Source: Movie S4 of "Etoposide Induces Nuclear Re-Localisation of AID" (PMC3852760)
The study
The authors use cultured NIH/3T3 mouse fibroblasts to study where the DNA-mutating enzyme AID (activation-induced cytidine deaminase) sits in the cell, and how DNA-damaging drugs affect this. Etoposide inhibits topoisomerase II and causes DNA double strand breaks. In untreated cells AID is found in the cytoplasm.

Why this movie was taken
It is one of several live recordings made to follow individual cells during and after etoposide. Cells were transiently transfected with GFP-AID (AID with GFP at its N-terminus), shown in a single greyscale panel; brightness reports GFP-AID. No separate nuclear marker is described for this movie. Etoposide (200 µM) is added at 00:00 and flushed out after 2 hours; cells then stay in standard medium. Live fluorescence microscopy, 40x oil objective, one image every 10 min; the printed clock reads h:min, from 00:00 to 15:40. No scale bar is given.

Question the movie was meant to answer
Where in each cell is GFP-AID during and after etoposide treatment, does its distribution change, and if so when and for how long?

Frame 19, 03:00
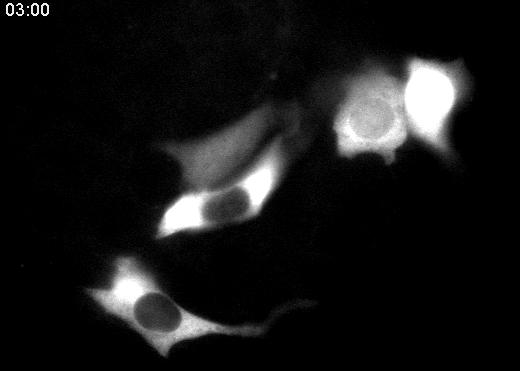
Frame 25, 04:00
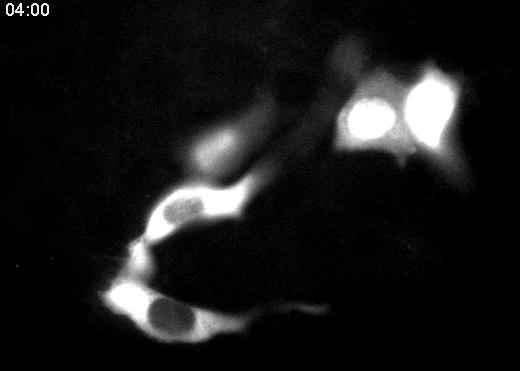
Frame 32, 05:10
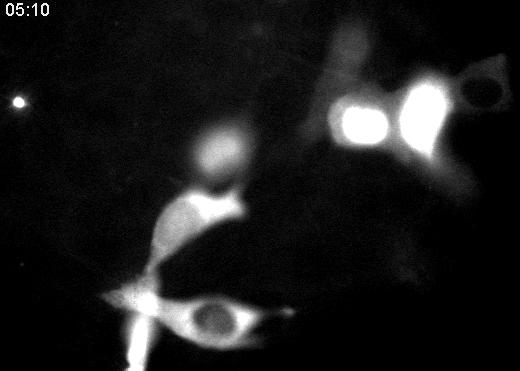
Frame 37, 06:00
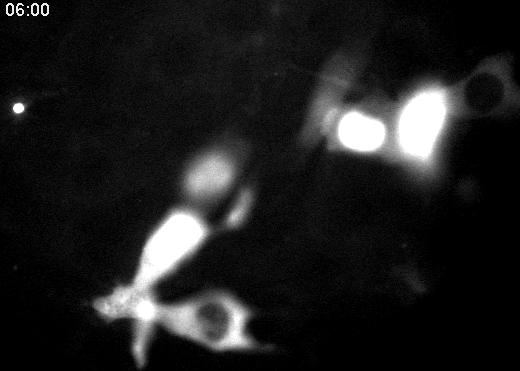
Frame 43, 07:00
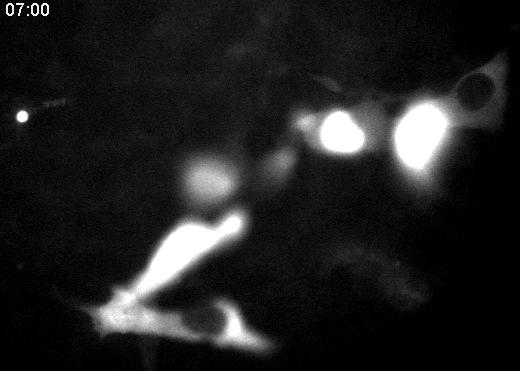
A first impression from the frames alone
A non-responder's nucleus fills with GFP-AID within about ten minutes, stops at equality, then clears in two phases. Seen: the nucleus is dark at 04:20, close to cytoplasmic level at 04:50 with its outline still visible, dark again by 05:10, and nearer its old level by 06:00. The cytoplasm dims during the filling. The two lasting responders took about 40-50 min to equalise and then overshot; this cell equalised abruptly and did not overshoot. The neighbour's thick, swollen process crosses the cell at the same time. Inference: a nuclear envelope rupture that resealed and was then cleared by export fits the speed, the stop at equality and the mechanical setting. A spontaneous AID import pulse is the main alternative. If it was rupture, a static scoring of nuclear AID after etoposide would mix two different mechanisms.

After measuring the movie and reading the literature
Brief AID flood of one nucleus, already published
In one etoposide-treated fibroblast a DNA-mutating enzyme normally kept outside the nucleus fills it within ten minutes and is mostly gone twenty minutes later; the authors already show this same cell in a supplementary figure, and whether a leak in the nuclear envelope caused it was not and cannot be tested in this movie.

The rupture test cannot be run here: Movie S4 has one channel, no nuclear marker, and one event in one cell. What follows is a confirmed event with an open cause.

Cells keep AID out of the nucleus because it mutates DNA. In Movie S4 one fibroblast that never becomes a lasting responder lets GFP-AID in briefly. Its nucleus is dark at 04:20 (54 grey levels above background), slightly raised at 04:30 (68), filled at 04:40 (186) and 04:50 (168), and mostly cleared at 05:00 (87). Relative to cytoplasm on its right it goes from 0.28 to 0.91 and back to 0.36. The cytoplasm falls as the nucleus fills. Edges soften somewhat, but blurring cannot reproduce the lost contrast at that edge width.

Several measurements go against the first reading. The peak is one frame earlier than stated. Equality depends on the reference: the thin ring around the nucleus gives 1.29 and 1.05. The summed cell signal rose by 29%, so simple redistribution is not shown, though saturation spoils this test. The slow clearing phase is weak, lying mostly in the lower half of the nucleus. The neighbour crosses the cell's tail, not its nucleus; a pointed nuclear corner at 04:30 is only suggestive. Responders fill over 80 min or more by eye, in line with the paper's 110 min.

The observation is not new. Figure S1B is a montage of this very cell, and the text reports transient entry of 20-30 minutes in two of 42 cells. None of the five cells in the four other movies showed one, as that rarity predicts.

The paper gives no mechanism for the transient. A brief envelope tear, resealed and cleared by Crm1 export, is slightly preferred at about 45%: filling within one interval looks like mixing, and published ruptures recover with half-times near 13 minutes in their fast class. A regulated pulse is almost as likely. Le and Maizels described AID pulses of 27 +/- 9 minutes in untreated HT1080 cells at the same sampling. A nuclear-localised red protein in the same cell would separate them.

Movie S5 has such a protein, in one lasting responder. Its cytoplasmic red is higher around AID entry and later falls, but the two distance bands disagree on timing, the nuclear red is saturated, and the cell changes shape. It is a lead, not evidence about the transient.

Overall: a real event, already shown in the source paper and closely matched by later literature; rupture is plausible and untested.

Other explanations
1) Regulated AID nuclear pulse, about 42%. For: Le and Maizels report 27 +/- 9 min pulses in 12.5% of untreated HT1080 cells at 10-min sampling, nearly this time course; needs no neighbour. Against: one-interval filling that stops near the side-cytoplasm level looks like mixing, though only two frames and one reference support this. I saw no rupture control in the passages I read of that paper, so the two readings may overlap (inference).
2) Abortive version of the etoposide response, about 9%. For: same drug, neighbours relocalising. Against: lasting responders take about 110 min; this cell takes 10 and reverses.
3) Focus, overlay or projection as sole cause, about 3%. For: edges soften in frames 29-30. Against: blur test, falling cytoplasm, outline still visible at 04:50.
4) Mitotic envelope breakdown, under 1%: no rounding or division.

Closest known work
Nearest: PMC3852760 (source, opened): the same cell, Figure S1B; no mechanism. PMC6411215 (Le and Maizels 2019, passages opened): AID enters nuclei of HT1080, GM639 and Ramos cells in about 30-min pulses in about 10% of cells; same protein, sampling and duration; differs in being untreated, human, and read as regulated pulsing. PMC4962089 (passages opened): spontaneous nuclear ruptures with fast and slow recovery; similar kinetics, NLS reporters leaking out, no AID. PMC13025569 (passages opened): review stating that DNA damage can induce envelope rupture, with ATR central; no AID. PMC8657813, PMC9617480 (abstracts only): interphase rupture and repair. LEFT AS NEW: only the intensity trace and the untested rupture reading of this one cell.

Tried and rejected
Focus loss tested by blurring frame 28: not enough alone. Whole-cell conservation tried; the sum rose, spoiled by saturation and thresholding. Perinuclear-ring ratio set aside because the ring falls in thin cytoplasm, but its values (1.29, 1.05) are reported. First S5 mask mixed nucleus and cytoplasm; replaced by distance bands. Upper-right cell of S4 considered as a second transient: it keeps filling, stays nuclear, and is saturated. Responder traces not measured.

